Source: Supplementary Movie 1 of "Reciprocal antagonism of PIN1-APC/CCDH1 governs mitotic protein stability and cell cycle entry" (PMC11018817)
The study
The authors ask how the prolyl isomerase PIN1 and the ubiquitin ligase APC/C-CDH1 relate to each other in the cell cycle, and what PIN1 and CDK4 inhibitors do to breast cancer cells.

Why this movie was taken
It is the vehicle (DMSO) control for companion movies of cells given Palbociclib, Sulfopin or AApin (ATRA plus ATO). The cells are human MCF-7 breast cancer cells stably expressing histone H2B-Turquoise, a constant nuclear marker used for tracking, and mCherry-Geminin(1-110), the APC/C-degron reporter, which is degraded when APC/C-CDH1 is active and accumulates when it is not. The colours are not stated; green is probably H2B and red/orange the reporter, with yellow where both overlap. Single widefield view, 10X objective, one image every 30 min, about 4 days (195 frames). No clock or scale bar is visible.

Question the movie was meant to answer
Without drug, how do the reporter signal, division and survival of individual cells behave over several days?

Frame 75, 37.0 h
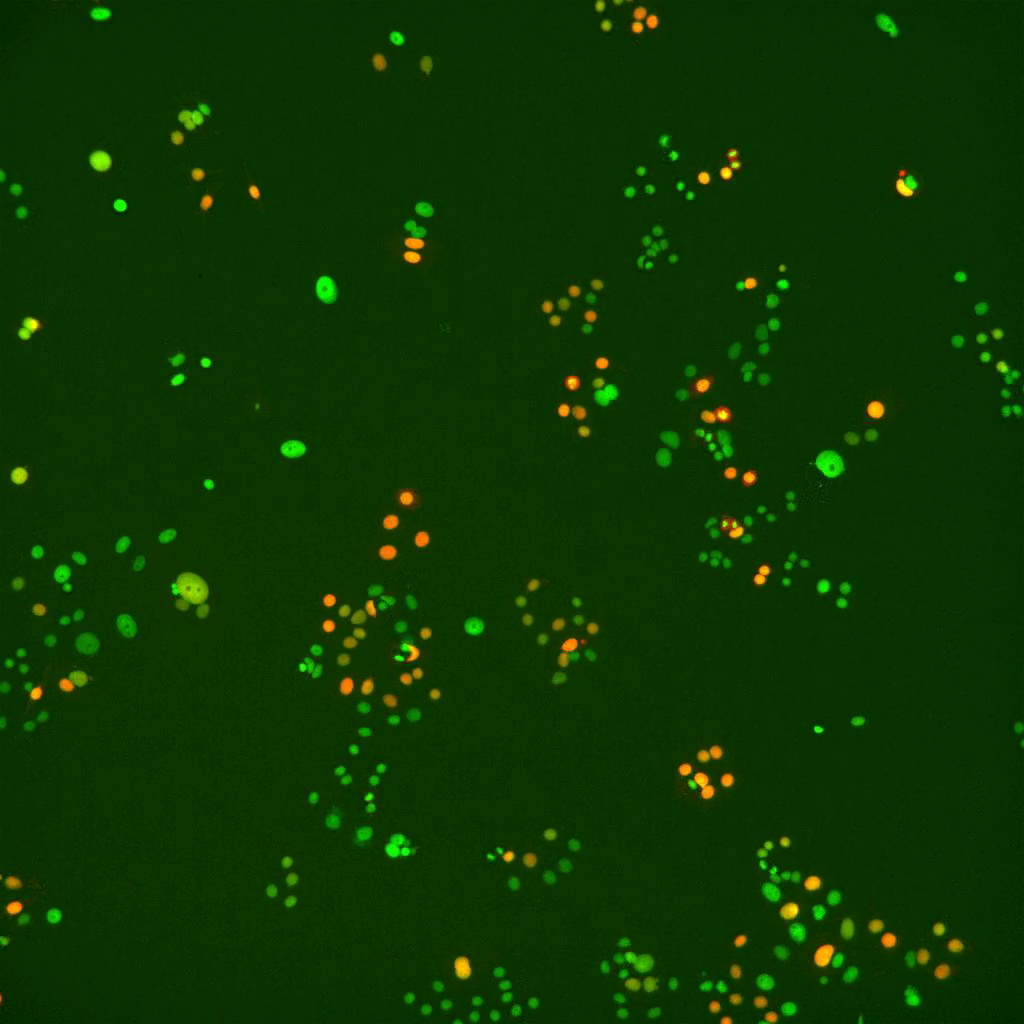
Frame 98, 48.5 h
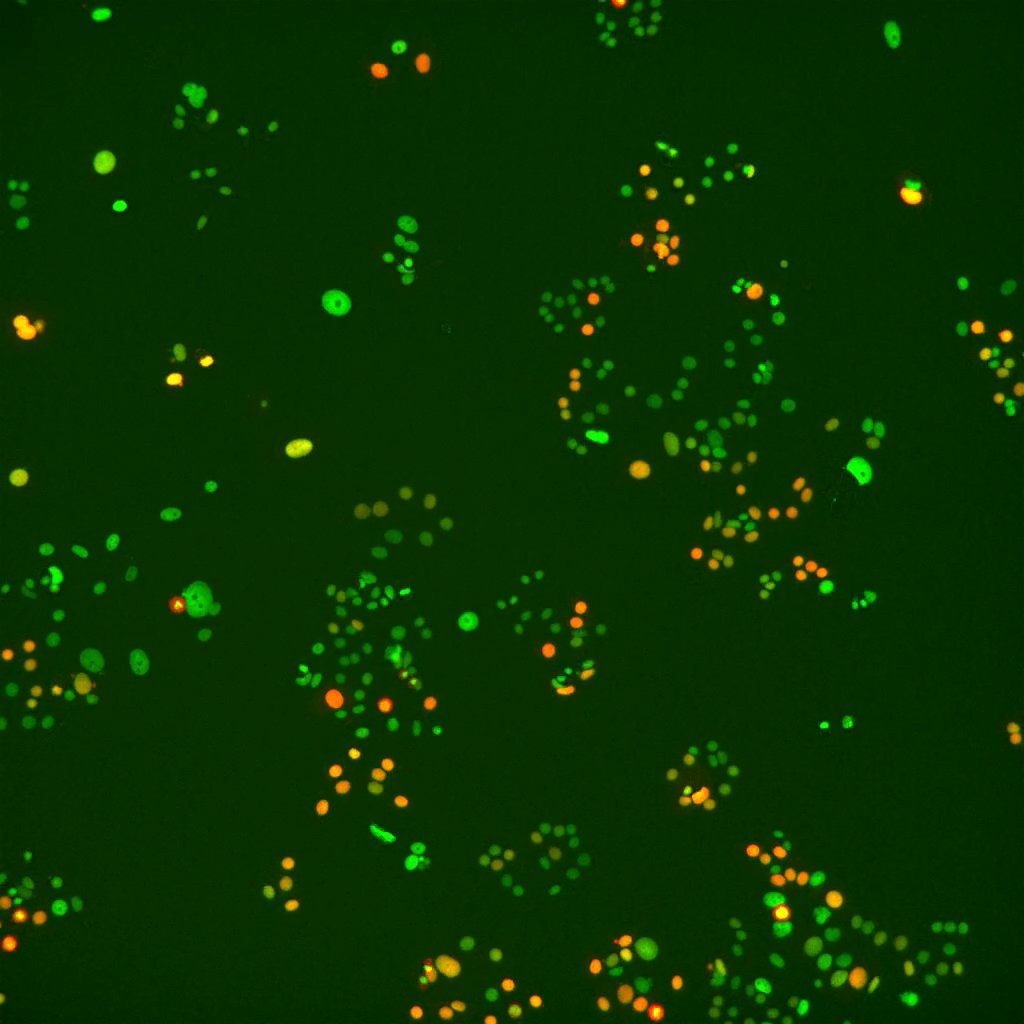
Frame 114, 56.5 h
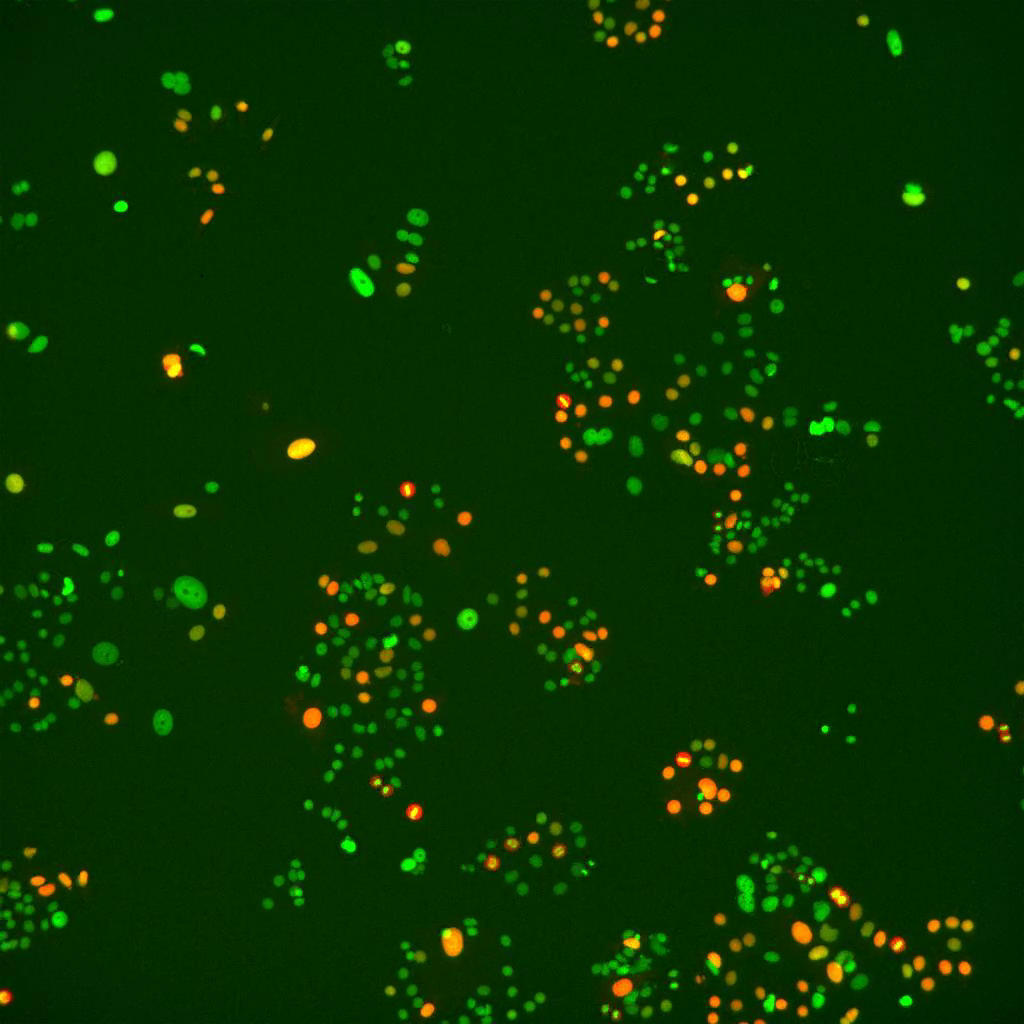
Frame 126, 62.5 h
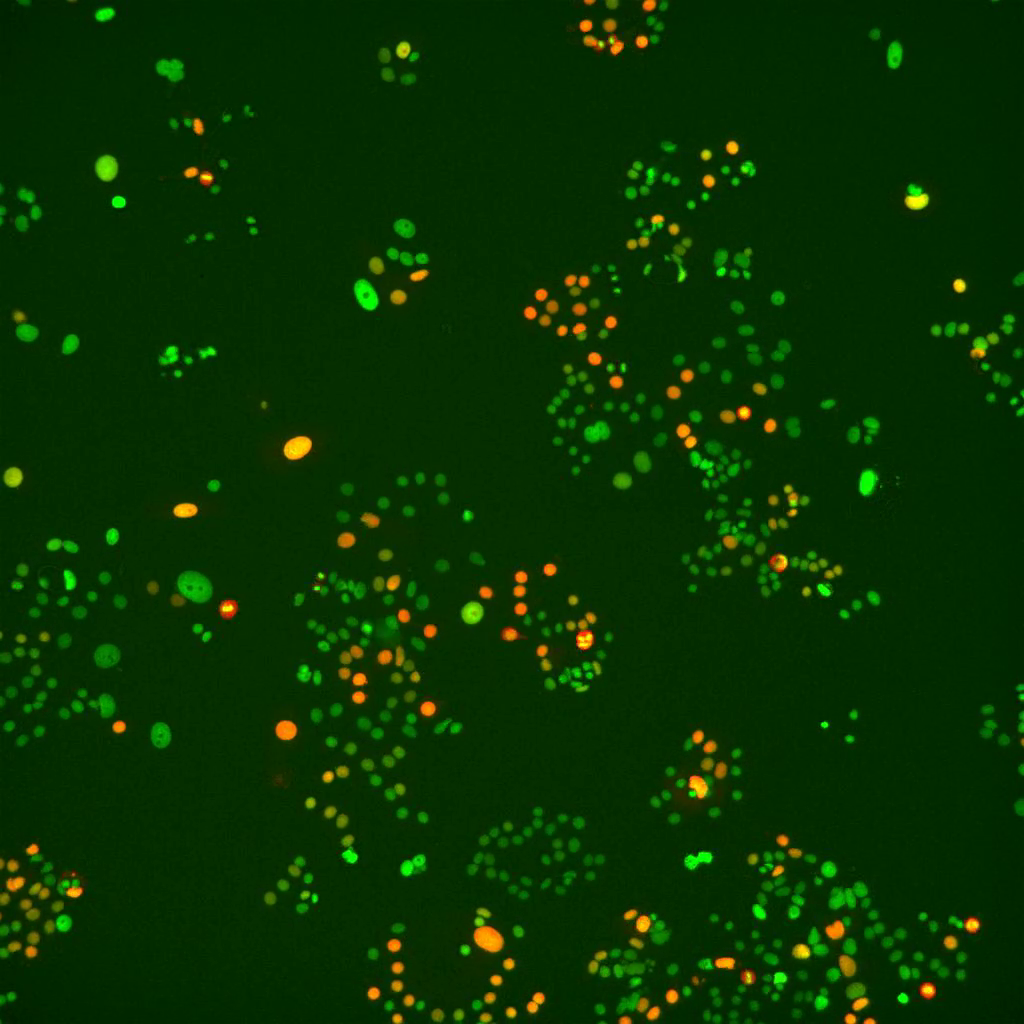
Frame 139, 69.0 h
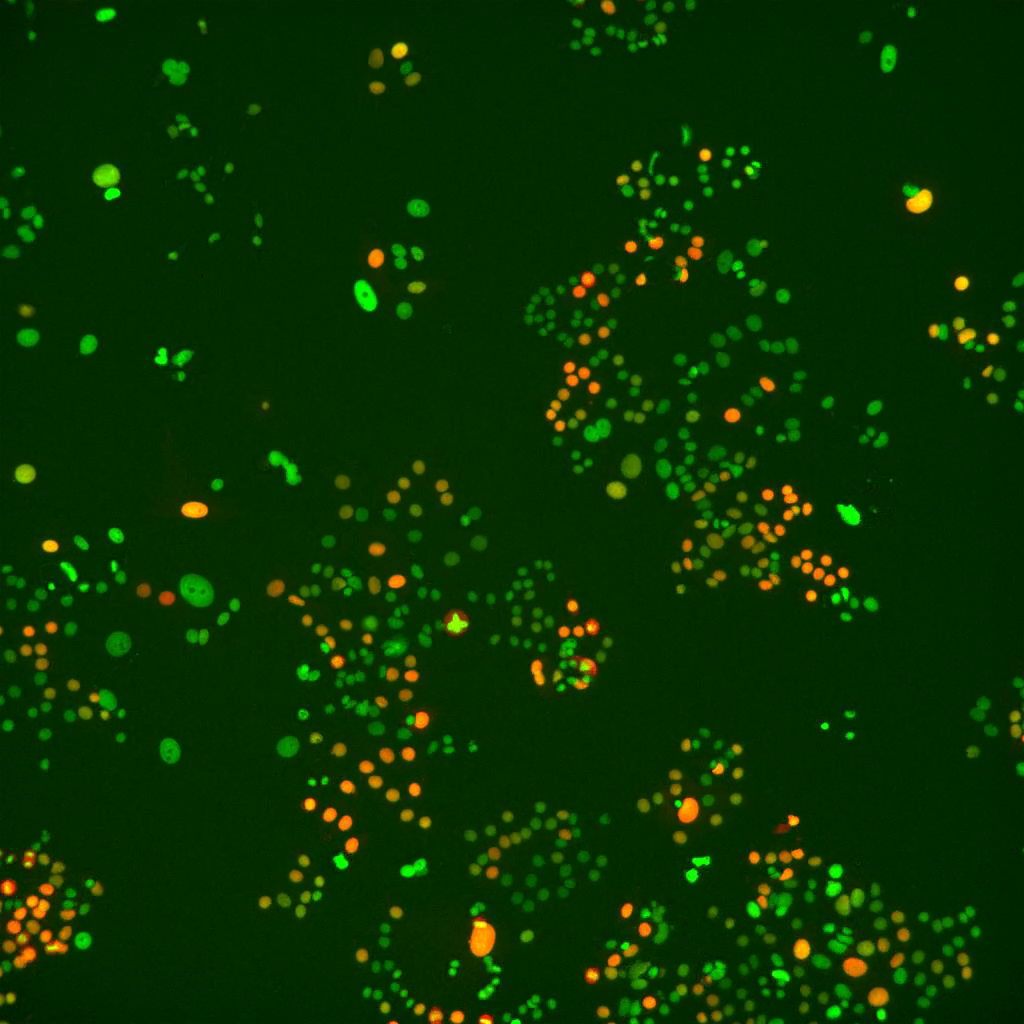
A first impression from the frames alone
Gradual APC/C reactivation in the giant is followed by nearly 60 h of stable reporter-low survival. Seen: the giant is reporter-saturated for about 35 h, fades over about 3 h with its H2B nucleus intact, then stays low and single to the end without refilling while neighbours divide. Other nuclei show a similar slow loss. Established: in other cells, DNA damage can trigger APC/C-CDH1 in G2 through p53 and p21, giving mitotic skipping and senescence. Inference: untreated MCF-7 cells appear to use a spontaneous version of this exit. This is the background against which PIN1 or CDK4 inhibitor effects should be read.

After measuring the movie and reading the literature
Giant cancer cell quits the cycle without dividing
In a drug-free dish of breast cancer cells, one giant nucleus that had carried a strong "past G1" signal for 35 hours lost it within about four hours without visible mitosis, then stayed undivided for the remaining 57 hours; about 15 other cells lost the signal in a similar way, but at least four of them later refilled it.

Cells normally destroy the Geminin reporter as they finish mitosis, when APC/C-CDH1 comes on, and refill it from S phase. The question was whether one giant nucleus in the vehicle movie emptied its reporter without dividing, and what that means. The mechanism cannot be tested here: there is no second APC/C substrate, CDK2 sensor, knockdown, damage or senescence marker, or DNA content.

The event is there, in this one giant. It was followed in every frame. Red sat at the display ceiling for 35 h, then fell from 222 to 7 grey levels between 35.5 and 40 h, with a fitted half-life near 0.7 h. H2B neither condensed nor split and the nucleoli stayed in place. For the last 57 h red never exceeded 8 while neighbours filled and divided. Display jumps, repeats and focus do not explain it. Clipping hides the true plateau.

It is not unique. Of 21 vehicle candidates, all viewed, about 16 are clear non-mitotic losses, 2 are mitoses and 3 unclear. Before anything was added at about 25 h (timeline from Fig. 5c), 13 of 15 candidates hold, with at least one in each of four movies. Drug or vehicle is therefore not required.

'Stable survival' does not generalise. Of 15 vehicle candidates followed for at least 40 frames, 5 crossed the refill threshold and 4 are clean by eye: the same undivided nucleus turned green, then red again. These look like endocycles. No large nucleus refilled strongly (0 of 15 in four movies), but many were watched too briefly to claim a size rule, and one Sulfopin giant never reset.

The best reading for the giant is interphase APC/C-CDH1 reactivation and exit from S/G2 without mitosis (about 80%). Lost expression remains possible (about 10%). The first reader's p53/p21 and senescence steps are untested; a long polyploid pause fits as well.

The paper uses vehicle cells as cycling controls. It scores about 10% (Fig. 5d) and 20% (Fig. 3h) as arrested without separating exit before and after division. Supplementary Fig. 6j puts vehicle S/G2/M mostly near 13 h, so this giant lies outside. I found no mention of giants or untreated G2 exit in the parts read. The nearest known result is MCF7 cells reactivating APC/C without mitosis under CDK4/6 inhibition (PMC10338338); exit and refill are known under a PARP inhibitor (PMC12871375). What is left is a drug-free example: a new case of a known kind, and a caution for counting arrest.

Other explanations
1. Endocycle gap (polyploid G1 between S phases): same switch, expected to refill. Seen to refill in 4 smaller DMSO nuclei, so this is the better reading for those cells; for the giant about 30%, since 57 h without refill weighs against it but a long pause is possible.
2. Missed mitosis or slippage between frames: about 3%. Gradual fall over 9 frames without condensation; true mitoses show condensed H2B.
3. Lost reporter expression: about 10%. Explains no refill, but needs a protein already turning over with a half-life below 1 h. Cannot be excluded without a second substrate.
4. Bleaching, focus, display scaling: about 1%. Neighbours and green do not follow.
5. Nuclear rupture or death: about 2%. Nucleus intact for 57 h.
6. Vehicle or medium change at about 25 h: cannot be excluded for this one nucleus (10 h later), but 13 earlier events show it is not required.

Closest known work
Nearest: PMC10338338 (opened at passages; Nature 2023): S/G2 cells lose CDK2 activity and reactivate APC/C without mitosis, including an MCF7 cell with APC/C and CDK2 reporters plus H2B-mTurquoise (Suppl. Video 4). Same event and cell line; there mitogen or CDK4/6 signalling was removed. Left as new: only that it occurs in drug-free MCF-7 cells, including one giant.
PMC12871375 (opened at passages; bioRxiv 2026): MCF7 leave G2 to a polyploid G0 under talazoparib (41%), 20% of these re-entering the cycle - the same exit-then-refill seen here, with a drug.
PMC5418196 and PMC6156224, opened at passages: damage, p21 and APC/C-CDH1 loss of cyclin B1, senescence in RPE-1.
Abstracts only: PMC5364389 (natural damage raises p21 in mother G2), PMC5177773 and PMC5923373 (polyploid giants), PMC10659931 (enlarged cells withdraw).

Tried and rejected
My first draft said the five largest DMSO nuclei never refilled; follow-up shows two were watched only about 15 h, so that is withdrawn as a contrast. It also gave 4 refills from tracks unviewed by eye; the tracker flags 5, and 4 hold on viewing. The loose filter (450 DMSO hits) includes mitoses and link errors. Rates per 1000 red nucleus-hours (DMSO 1.3, Palbociclib 5.0, Sulfopin 2.6, AApin 3.0) are not offered as a drug effect: one field each, candidates partly viewed. Integrated H2B is not used as DNA content: 85k to 113k while red, then about 93k as the display dims. Half-lives of the whole candidate sets (medians 1.0-1.3 h) include unverified events and are slower than the giant's 0.69 h. Repeats, jumps and channel loss were tested and rejected. First segmentation call gave no output and was rerun.

